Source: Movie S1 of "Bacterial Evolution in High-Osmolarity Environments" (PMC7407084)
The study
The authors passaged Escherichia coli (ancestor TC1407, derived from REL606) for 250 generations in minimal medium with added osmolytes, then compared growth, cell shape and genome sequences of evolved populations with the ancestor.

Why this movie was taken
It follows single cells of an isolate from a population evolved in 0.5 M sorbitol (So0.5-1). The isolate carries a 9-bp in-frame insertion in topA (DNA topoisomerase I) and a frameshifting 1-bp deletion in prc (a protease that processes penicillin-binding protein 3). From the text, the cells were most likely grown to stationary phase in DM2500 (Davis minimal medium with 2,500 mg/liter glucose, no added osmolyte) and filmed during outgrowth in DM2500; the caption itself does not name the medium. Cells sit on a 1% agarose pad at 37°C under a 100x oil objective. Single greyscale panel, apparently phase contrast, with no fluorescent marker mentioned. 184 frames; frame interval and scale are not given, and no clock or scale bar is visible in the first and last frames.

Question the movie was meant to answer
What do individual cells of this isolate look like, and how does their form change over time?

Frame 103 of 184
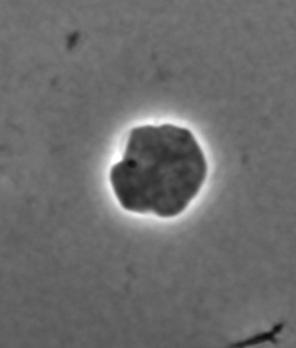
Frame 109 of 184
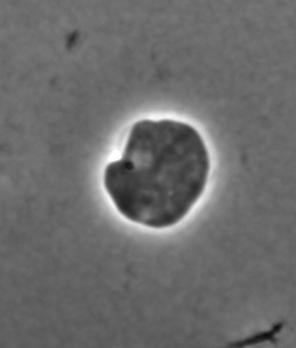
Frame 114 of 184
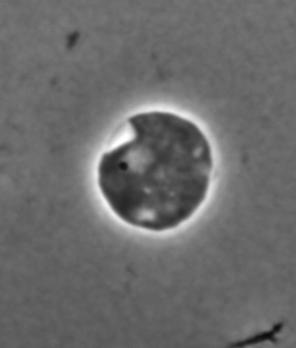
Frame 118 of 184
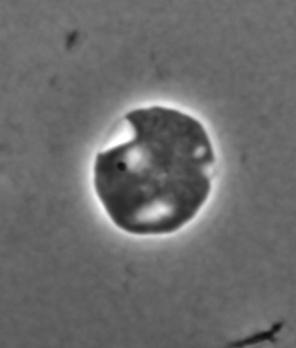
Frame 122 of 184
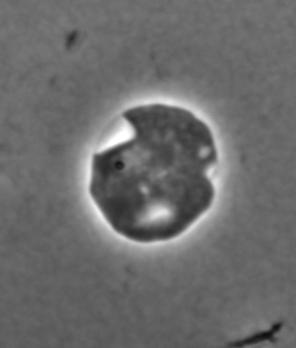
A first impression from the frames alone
Endocytosis-like capture of periplasmic fluid: a pale pocket grows under the notch, then brightens as the notch snaps shut. Seen: a faint haze next to the dark spot is present by frames 103-105 and is a distinct rounded patch by frame 109. Between frames 109 and 110 the notch beside it fills with dense cytoplasm, the pocket becomes brighter, and the remaining gap is a wedge nearer the shoulder. The inclusion stays almost still, so the cell did not roll. The pocket precedes the snap, so one possible order is that the inner membrane first folds inward under the swollen periplasm and the fold is then pinched off. Recovering Vibrio cholerae spheroplasts are reported to engulf excess periplasm (PMC10602287); something similar during ordinary outgrowth of an E. coli mutant would be notable. A focus change could add to the brightening because the lower pocket brightens too.

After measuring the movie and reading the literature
Bacterium's outer fluid pocket may fold inside
In one swelling E. coli mutant, pale patches formed inside the cell under two of three edge dents just as those dents filled in, as though fluid at the edge was being folded inward, but other patches arose without any dent and no sealed, swallowed bubble is shown.

What cannot be tested comes first. This is one cell, in phase contrast, with no membrane or periplasm marker and no z-stack, and the paper has no second movie. Whether the pale material is periplasmic fluid, and whether any pocket is sealed, cannot be decided here.

The cell swells into a blob whose dark cytoplasm no longer fills its outline. A bright bay lies at the left edge beside a dark inclusion from about frame 87, and a faint outer line spans it. The authors describe such cells as having large periplasmic spaces.

The first reader's sequence is seen. A patch inside the bay rises from about 10 grey levels above cytoplasm at frame 105 to 34 at frame 109, 63 at frame 110 and 102 at frame 117. Between frames 109 and 110 the cytoplasm edge jumps 5.5 px outward and a wedge opens nearer the shoulder. The inclusion moves about 3 px with unchanged contrast, so rolling or a focus jump does not explain the step. A dense rim then separates pocket from edge.

How general is it within the cell? Two of three filling notches gave an internal pocket: left, and bottom over frames 105-110. A shallow top notch vanished without one. At frame 114 only two of seven pale spots lay under a filled notch. One spot near the right edge later opened to the edge.

Other measurements also go against engulfment. The pocket brightened by similar amounts at frames 115 and 117 with no snap, and fell from 102 to 20 over frames 117-123 and to 4 by frame 130. Upper and lower pockets change together (r = 0.64), and the upper pocket's level follows inclusion contrast (r = 0.61), so focus or flattening may contribute; the lower pocket does not follow it (r = -0.34). The two bodies left after lysis cannot be traced to the pockets.

My best guess, at about 0.5, is that cytoplasmic lobes overrun periplasmic bays and leave open folds or overlaps. Independent vacuoles or thinning are put at 0.28, a sealed vesicle at 0.12 and focus at 0.1. The role of the prc or topA mutations is untested.

The source reports blobs, large periplasmic spaces and lysis; I found no pockets described or plotted. The nearest paper opened shows V. cholerae spheroplasts apparently engulfing excess periplasm, and reviews give an endocytic origin for E. coli vacuoles. What is new is a time course in one E. coli cell that may be of the same kind.

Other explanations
1. Sealed endocytosis-like vesicle (about 0.12). For: dense rim after the snap; cited E. coli precedents; two large round bodies after lysis. Against: the pocket fades to near cytoplasm level by frame 130; the post-lysis bodies cannot be traced to it.
2. Vacuoles forming within the cytoplasm, or local thinning of a flattening cell, independent of the notches (about 0.28). For: 5 of 7 pale spots at frame 114 have no filled notch; 1 of 3 filled notches gave none; two brightenings without a snap; cytoplasm also pales as the cell spreads. Against: the two most prominent pockets lie inside the two larger notches and appear as those fill.
3. Focus or display as main cause (about 0.1). For: changes in upper and lower pockets correlate (r = 0.64; permutation p = 0.0004, which ignores frame order); upper-pocket level correlates with inclusion contrast (r = 0.61); inclusion contrast falls 40 to 31 as the pocket fades; exposure changes at frame 111 (normalised). Against: lower-pocket level runs the other way (r = -0.34 with inclusion contrast); at the snap inclusion contrast and debris sharpness barely change; the edge really moves; in frames 118-121 the upper pocket drops 204 to 128 while the lower goes 213 to 203.
4. Cell rolling: inclusion moves only about 3 px and the outline is otherwise continuous.

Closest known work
Nearest paper opened: PMC10602287 (passages read). V. cholerae spheroplasts recovering on agarose: a translucent periplasmic bulge 'appeared to be engulfed' and was expelled as a vesicle, in the vast majority of 820 reversion events, with periplasmic mCherry. Same: an excess-periplasm bay apparently taken in during outgrowth. Differs: species, arabinose-induced spheroplasts, vesicle expelled and shape recovered; here the pocket fades and the cell lyses. What is left as new: a frame-by-frame record of a possibly similar event in one E. coli prc topA cell, without marker.
PMC9500057 (passages read): Kitasatospora L-forms form vesicles by membrane invagination; its discussion says internal vesicles can form in spherical E. coli shape mutants, and lists Bendezu and de Boer 2008, whose title names membrane involution and endocytosis. I could not find that paper in the collection, so this is second-hand.
PMC7582836 (passages read): review; everted membranes of E. coli and B. subtilis vacuoles 'strongly suggesting' an endocytic origin.
PMC7264237 (passages read): enlarged Lelliottia amnigena spheroplasts form a large periplasm and many vacuoles; membrane invades the cytoplasm when fluid is released beside it. I saw no passage following a spontaneous notch into a pocket.
PMC6463199 (keyword search only): giant E. coli protoplasts; only a cited title on vacuole-like structures matched.

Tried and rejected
Added on checking: a third notch and all pale spots were counted, and both counts weakened the notch-to-pocket link; the novel case was lowered from 0.2 to 0.12. The automatic top-notch depth is not usable from about frame 112, when it jumps to other edges. The first inclusion track began at a wrong position for frames 100 onward and was redone. Automatic area and gap values leaked or split and are not used. The bottom-edge trace fails at frame 115. Cell rolling and a focus jump were rejected as sole causes of the frame 110 step; focus is not excluded for later brightness changes. Linking pockets to the two post-lysis bodies was abandoned. The movie has no z-stack or marker, so sealing could not be tested.

